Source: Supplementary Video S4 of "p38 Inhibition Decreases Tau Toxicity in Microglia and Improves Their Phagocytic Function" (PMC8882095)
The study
The authors add recombinant human tau protein to primary microglia cultured from newborn C57BL/6J mice, and use the drug SB203580 (SB), a p38 MAPK inhibitor, to test what p38 signalling does in the cells' response to extracellular tau.

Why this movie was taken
It compares cell death in four conditions. Upper left: PBS + DMSO (vehicle control). Upper right: tau + DMSO. Lower left: PBS + SB. Lower right: tau + SB. Cells were pre-treated for 30 min with 20 µM SB or DMSO, then 0.5 µM tau or PBS was added and imaging began at once. Incucyte S3 live-cell imaging, 10× objective, images every hour for 24 h; the printed clock runs from 0d 0h 0m to 1d 0h 0m. Orange lines are software outlines of the cells; red dots mark Cytotox Red, a nucleic acid dye that reports cell death. Each panel is 1.29 × 1.29 mm; scale bar 400 µm.

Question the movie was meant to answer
Does inhibiting p38 change the amount of cell death in microglia with or without tau, and if so, when?

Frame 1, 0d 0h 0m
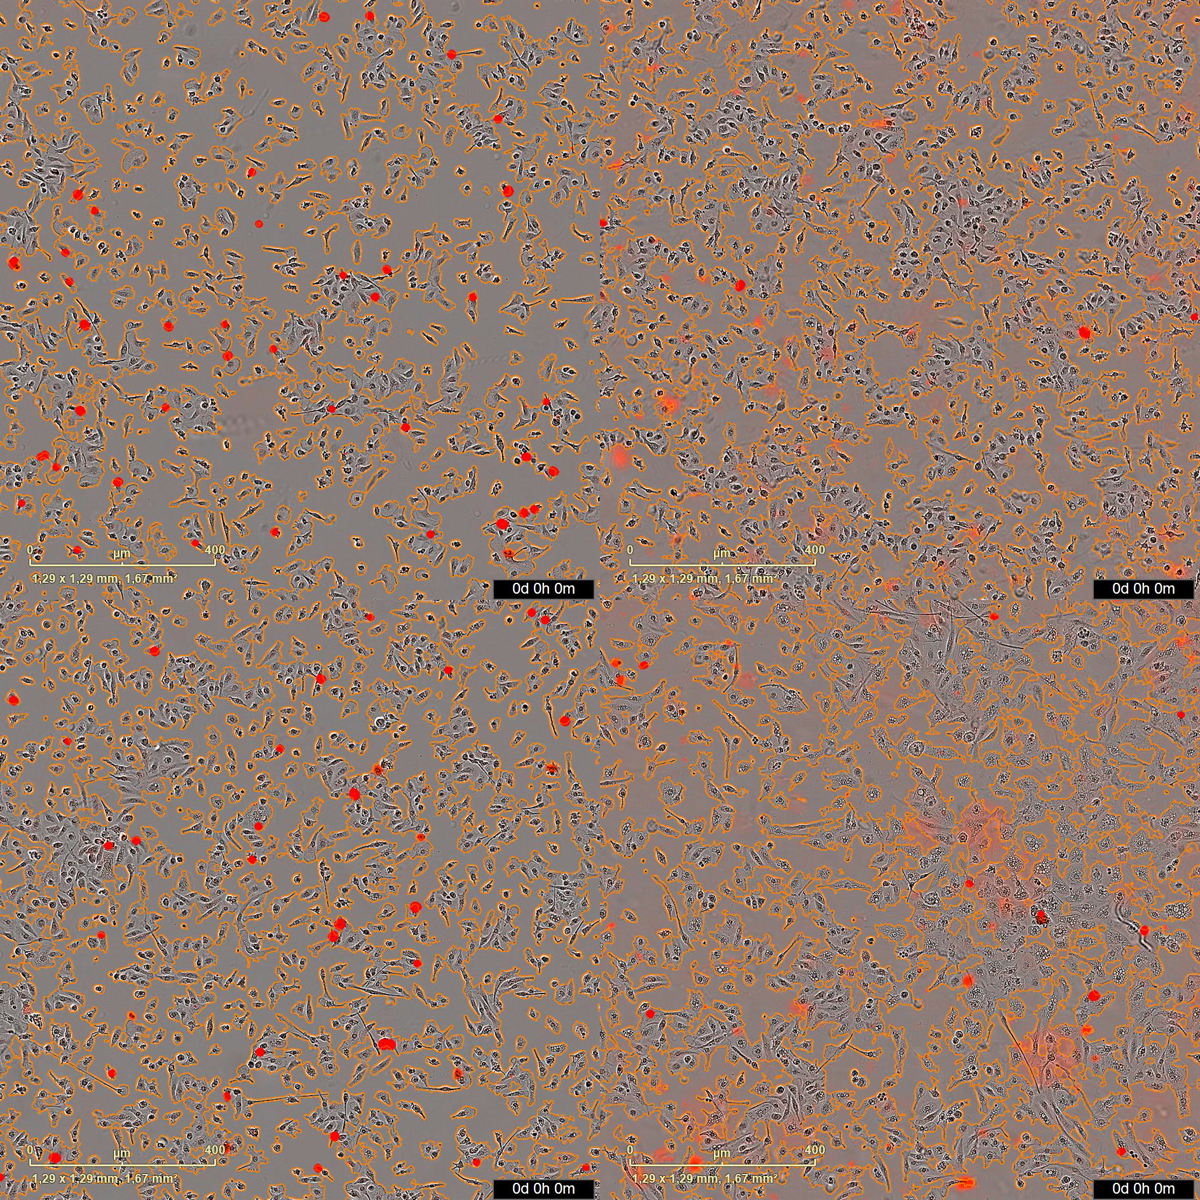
Primary mouse microglia, the brain's resident phagocytes, sit here without neurons and must handle recombinant tau added to their medium. Microglia are known to bind and engulf extracellular tau and to respond with inflammatory signalling. p38 MAPK is a stress kinase in that response, shaping cytokine output, cytoskeleton and survival; SB203580 blocks p38α/β catalytic activity. Cytotox Red enters only cells whose membrane has failed and binds their nucleic acid, so it reports late, lytic death rather than its trigger.

At time zero most cells in all four conditions are attached and exclude the dye. Both PBS wells already hold a few dozen compact, dye-filled cells, probably casualties of isolation and handling, so this is the baseline rather than a drug effect. The tau wells have fewer sharp dead cells but diffuse dye patches, possibly floating debris or released nucleic acid, perhaps complexed with tau; these should not be counted as deaths, and tau may even hide some early ones by competing for nucleic acid. Tau + SB cells differ most: many are broad and flat and already hold clusters of small clear vesicles, which the equally pre-treated PBS + SB cells mostly lack. That could be a very fast response of SB-primed cells to tau or a difference in plating, so each well is best judged against its own beginning.

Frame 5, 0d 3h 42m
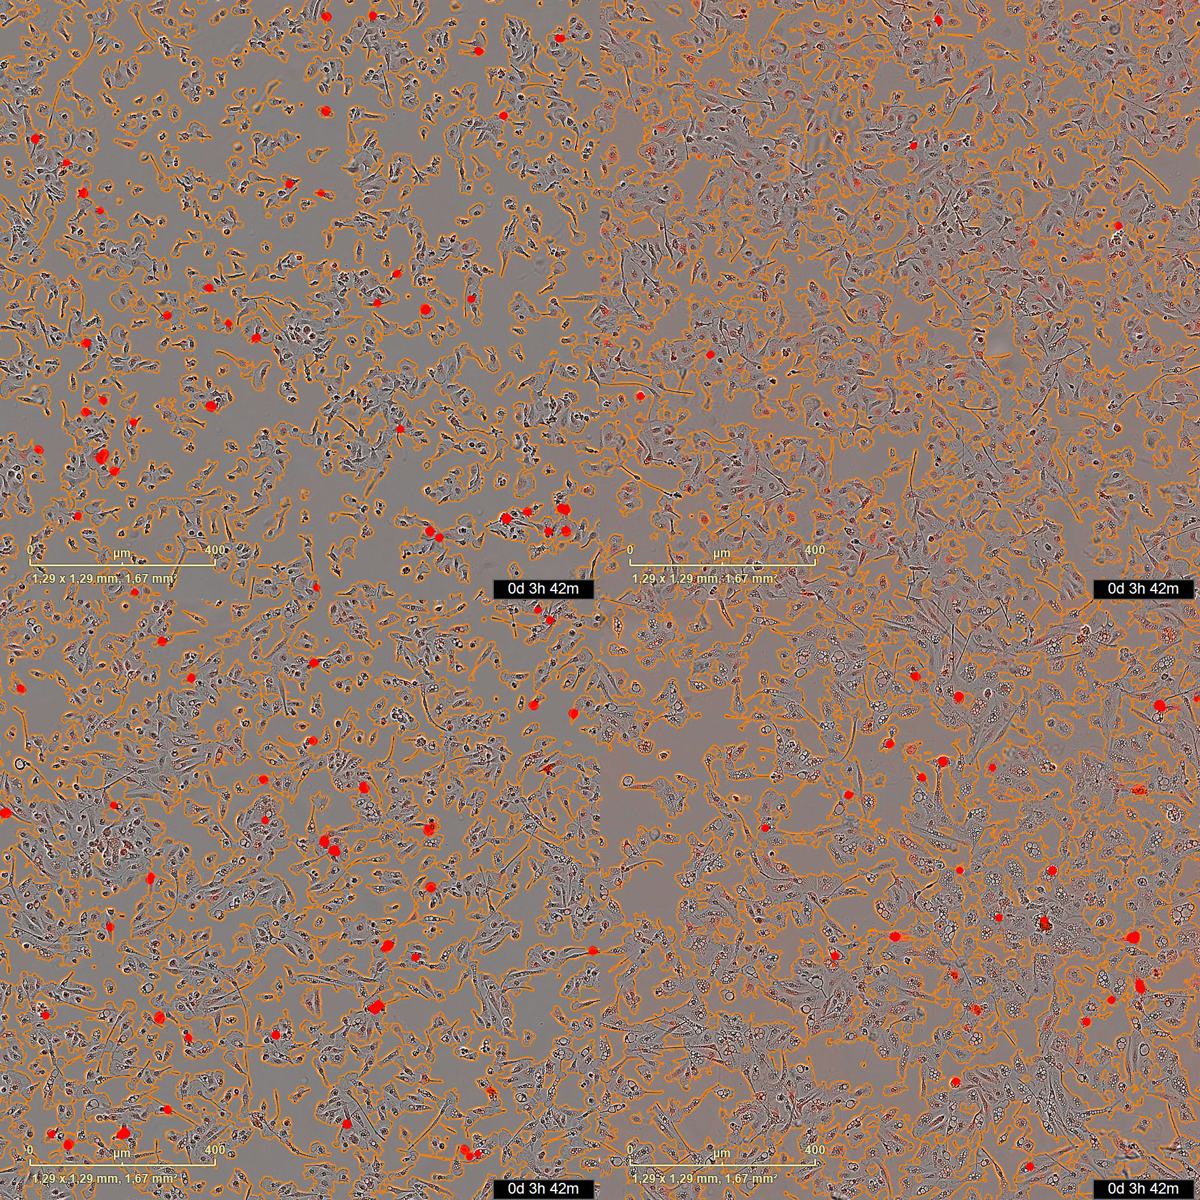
SB is filling microglia with vacuoles, and tau makes this faster and stronger. In tau + SB, the small vesicles seen at the start enlarge over successive hours into clear, phase-bright vacuoles in many cells. PBS + SB cells follow more slowly: small vacuoles are scattered among them by 1 h 42 min and common by now, while cells in the two DMSO wells stay largely free of them. So the drug is sufficient and tau adds to it. SB203580 is known to inhibit the lipid kinase PIKfyve as well as p38, and losing both swells late endosomes and lysosomes in other cell types (PMC10803372). Tau probably adds load to that pathway by driving uptake.

Dye-positive dead cells in tau + SB fall to a handful by 42 min, then climb to roughly two dozen, so death is beginning to rise; many vacuolated cells still exclude the dye. Tau + DMSO cells instead spread into broad, flat shapes with very few deaths, while both PBS wells stay near baseline.

The diffuse patches vanish within two hours, probably by dispersing or settling, and faint dye granules then appear inside living tau-treated cells, suggesting that they engulf dye-bound material.

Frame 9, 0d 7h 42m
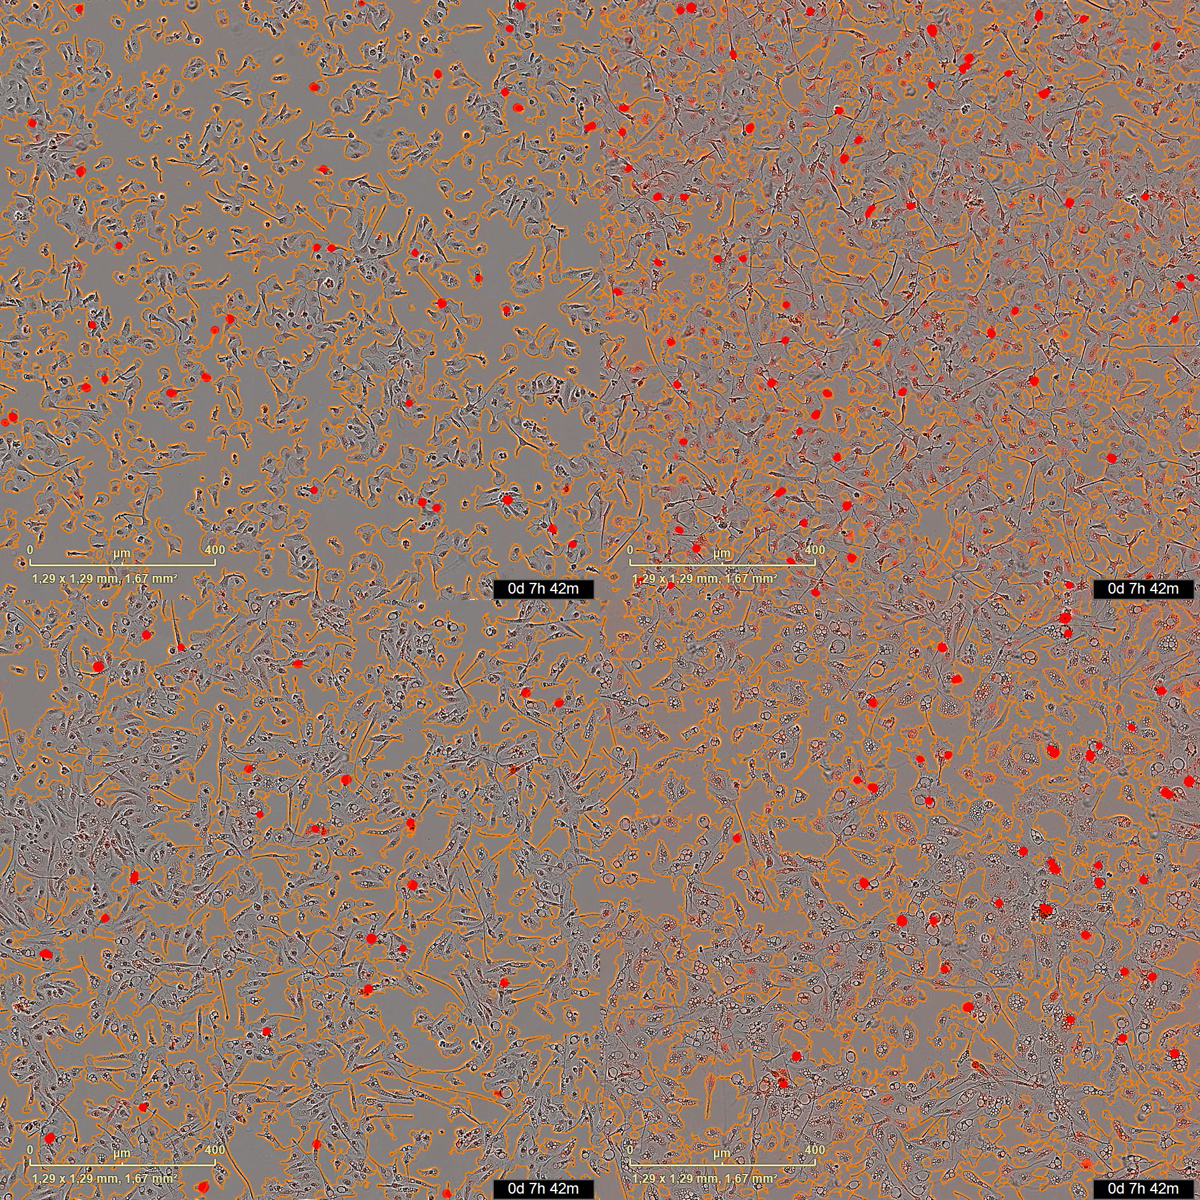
Tau alone has now begun to kill microglia, after a delay of several hours. In tau + DMSO, dye-positive cells stay below about ten until nearly 6 h, reach roughly two dozen by 6 h 42 min, then about double in the next hour. The deaths are scattered among cells that still exclude the dye. Most of those living cells have flattened further into a thin, nearly continuous layer, with long, slender cells lying among them, and their faint dye granules have become more abundant. That lag suggests a built-up response, perhaps inflammatory or lysosomal stress ending in lysis, rather than immediate membrane damage by tau; the route is unknown.

Tau + SB cells die earlier but then slow down: their count rises to about three dozen by 5 h and only to about forty now, although their vacuoles swell into large clear spheres. Vacuolation therefore does not mean imminent death. p38 activity may drive the later wave, though densities differ.

PBS + SB cells are now widely vacuolated too, without extra deaths, which separates the drug's vacuoles from killing by tau. Dye-positive cells decline somewhat in both PBS wells, probably through engulfment or detachment.

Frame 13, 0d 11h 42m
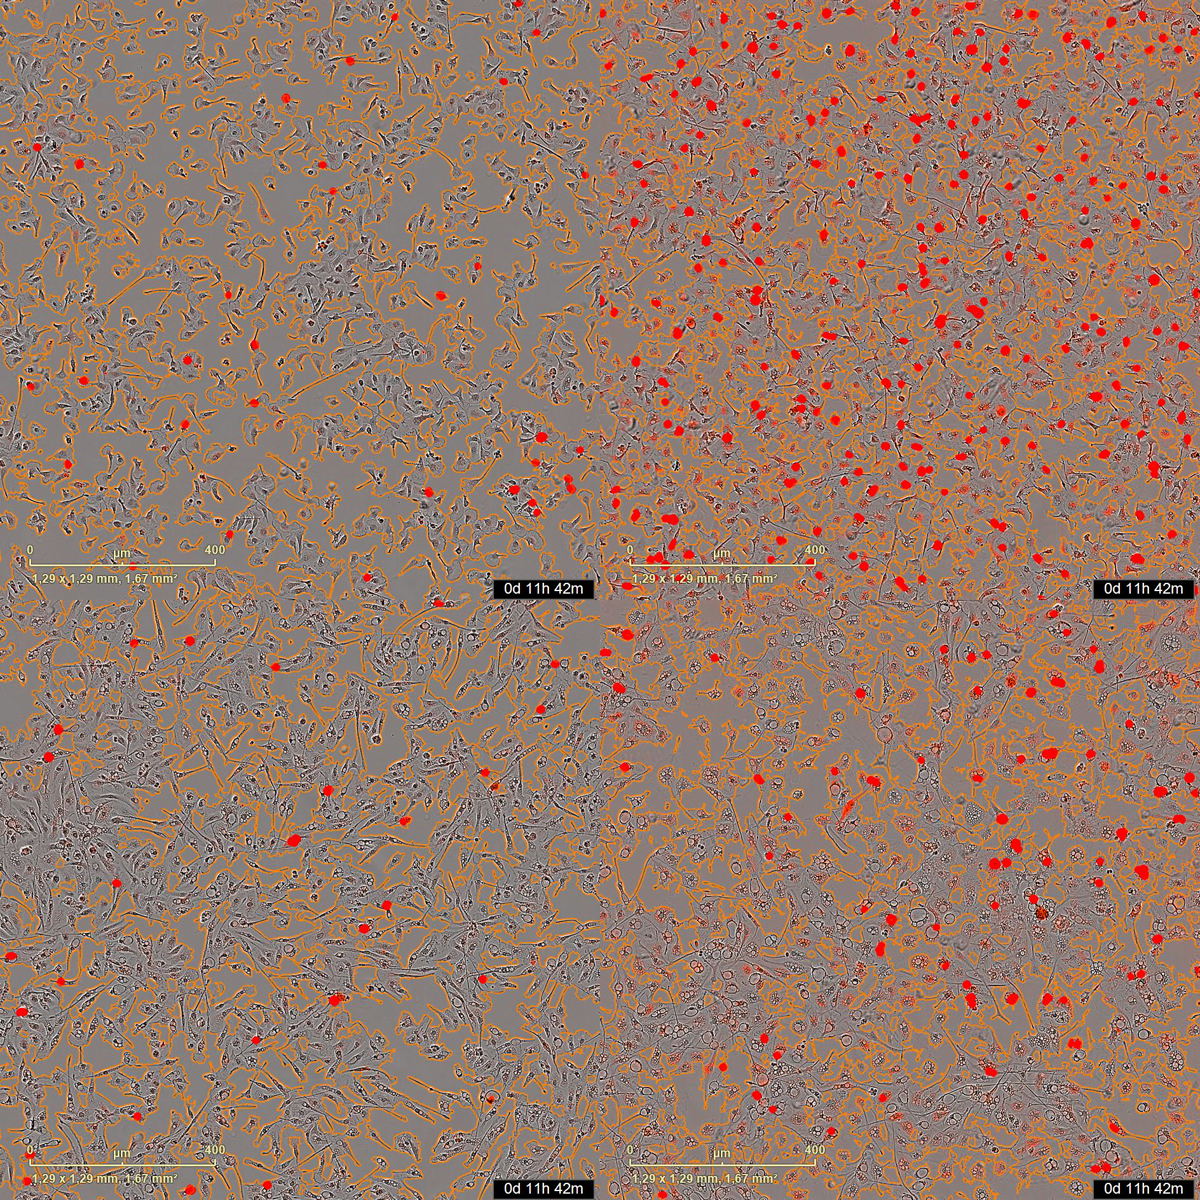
Tau-driven death has become a sustained wave, and SB is blunting it. In tau + DMSO, dye-positive cells rise every hour, from about sixty to just over two hundred, close to forty an hour with no plateau. They appear throughout the well rather than spreading from one focus, so cells probably reach their own limits at different times under a shared stimulus, though secreted factors could add to it. Cytotox Red cannot separate primary lysis from apoptosis that ends in membrane rupture.

Tau + SB cells also die, but far more slowly: their count rises from about forty to seventy, while most vacuolated cells still exclude the dye. Starting density alone hardly explains such different slopes. p38 probably helps convert tau stress into death, but SB203580 also inhibits PIKfyve, which controls endosomes and lysosomes (PMC10803372), so altered handling of engulfed tau could protect as well.

Vacuoles keep enlarging in PBS + SB cells, some into single large spheres, and small ones appear in some tau + DMSO cells. Both PBS wells remain at or below baseline, so the drug and its vacuoles are not noticeably lethal by themselves.

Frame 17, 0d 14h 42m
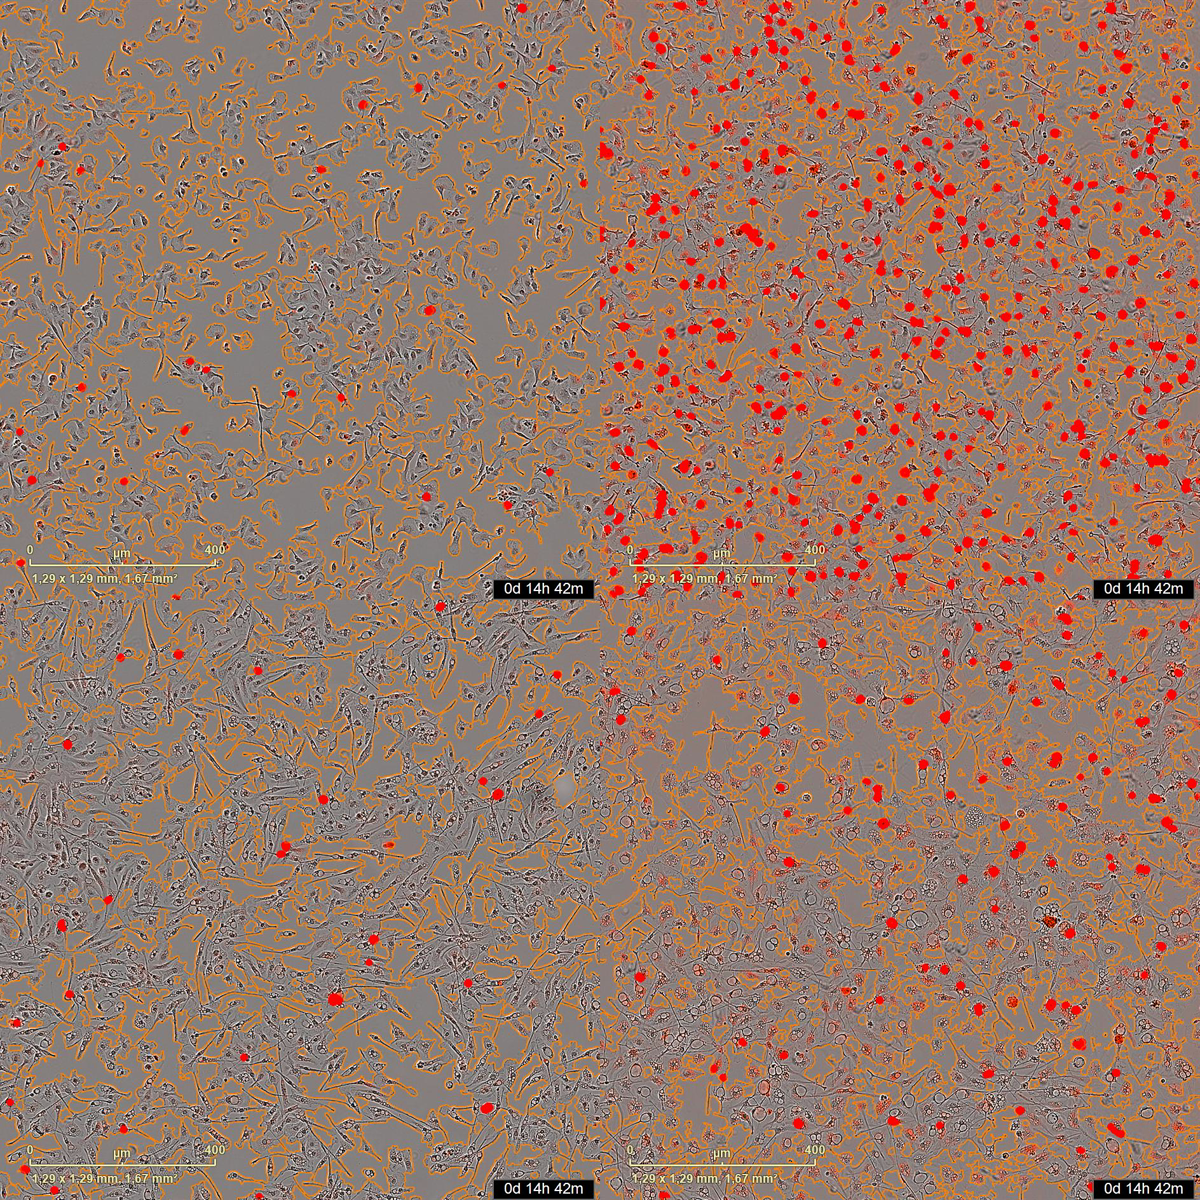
Tau-exposed microglia with working p38 keep dying, and the survivors are not keeping up with the corpses. In tau + DMSO, dye-positive cells rise from just over two hundred to about three hundred and forty in three hours, close to the earlier hourly pace. Because that pace is drawn from a shrinking living pool, the risk per surviving cell is probably rising, through accumulating internal stress or signals from lysed neighbours. Many survivors are narrow or compact and granular, with more bare substrate between them. Healthy microglia normally clear dead cells, so the build-up suggests that death outpaces engulfment or that tau-loaded cells engulf poorly.

Tau + SB cells creep up from about seventy to the mid-eighties, only about five an hour, while their large vacuoles persist. A vacuolated state lasting this long argues for tolerated trafficking stress, and the shallow slope suggests that SB prevents many deaths or delays them beyond this time. Their faint dye granules persist despite few deaths, so corpse uptake is unlikely to be the main source. Both PBS wells remain near or below baseline, and PBS + SB cells are growing into long, aligned, still vacuolated sheets.

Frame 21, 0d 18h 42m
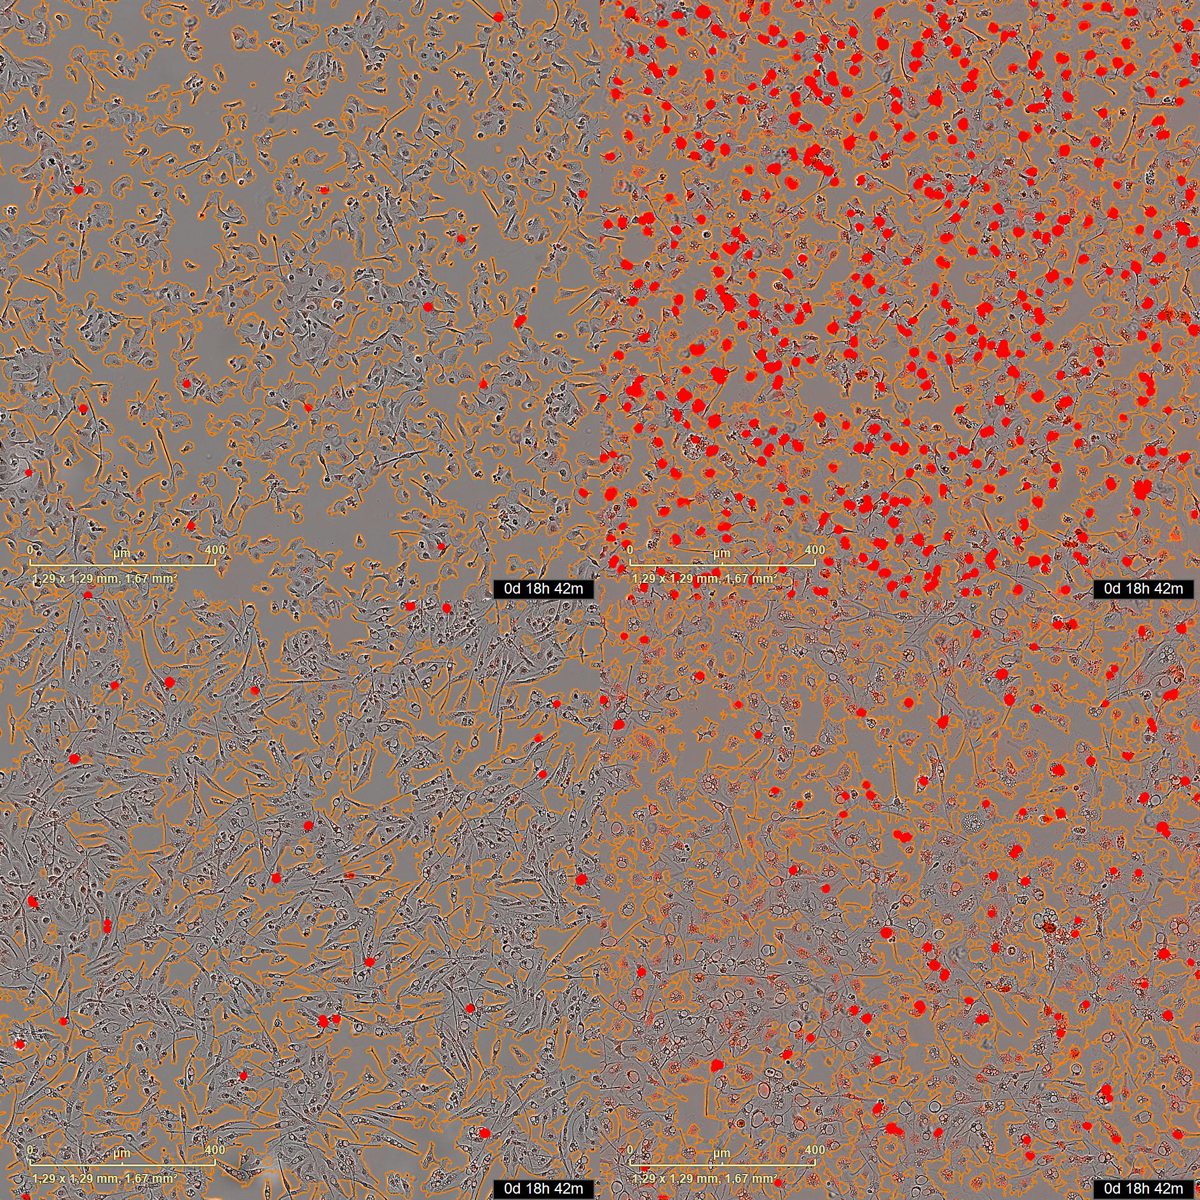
The tau-driven death wave is slowing in microglia with working p38. In tau + DMSO, dye-positive cells climb from about three hundred and forty to four hundred, roughly sixteen an hour against more than forty before. This weakens my suggestion that risk per survivor was rising. The most vulnerable cells have probably died, leaving a more resistant or less tau-loaded remainder, many of them compact, granular or vacuolated. Because the dye shows standing corpses, continued death balanced by detachment, engulfment or nucleic acid breakdown could also flatten the count, and corpses touching in clumps make it an underestimate.

Tau + SB cells have now levelled off near ninety dye-positive cells, with large vacuoles and faint dye granules in many survivors. The wave seen without inhibitor has therefore not simply arrived a few hours late, which favours protection over a short delay, though off-target drug effects remain possible. Cells in both PBS wells stay below their starting counts, and PBS + SB cells now cover most of their substrate as long, vacuolated cells.

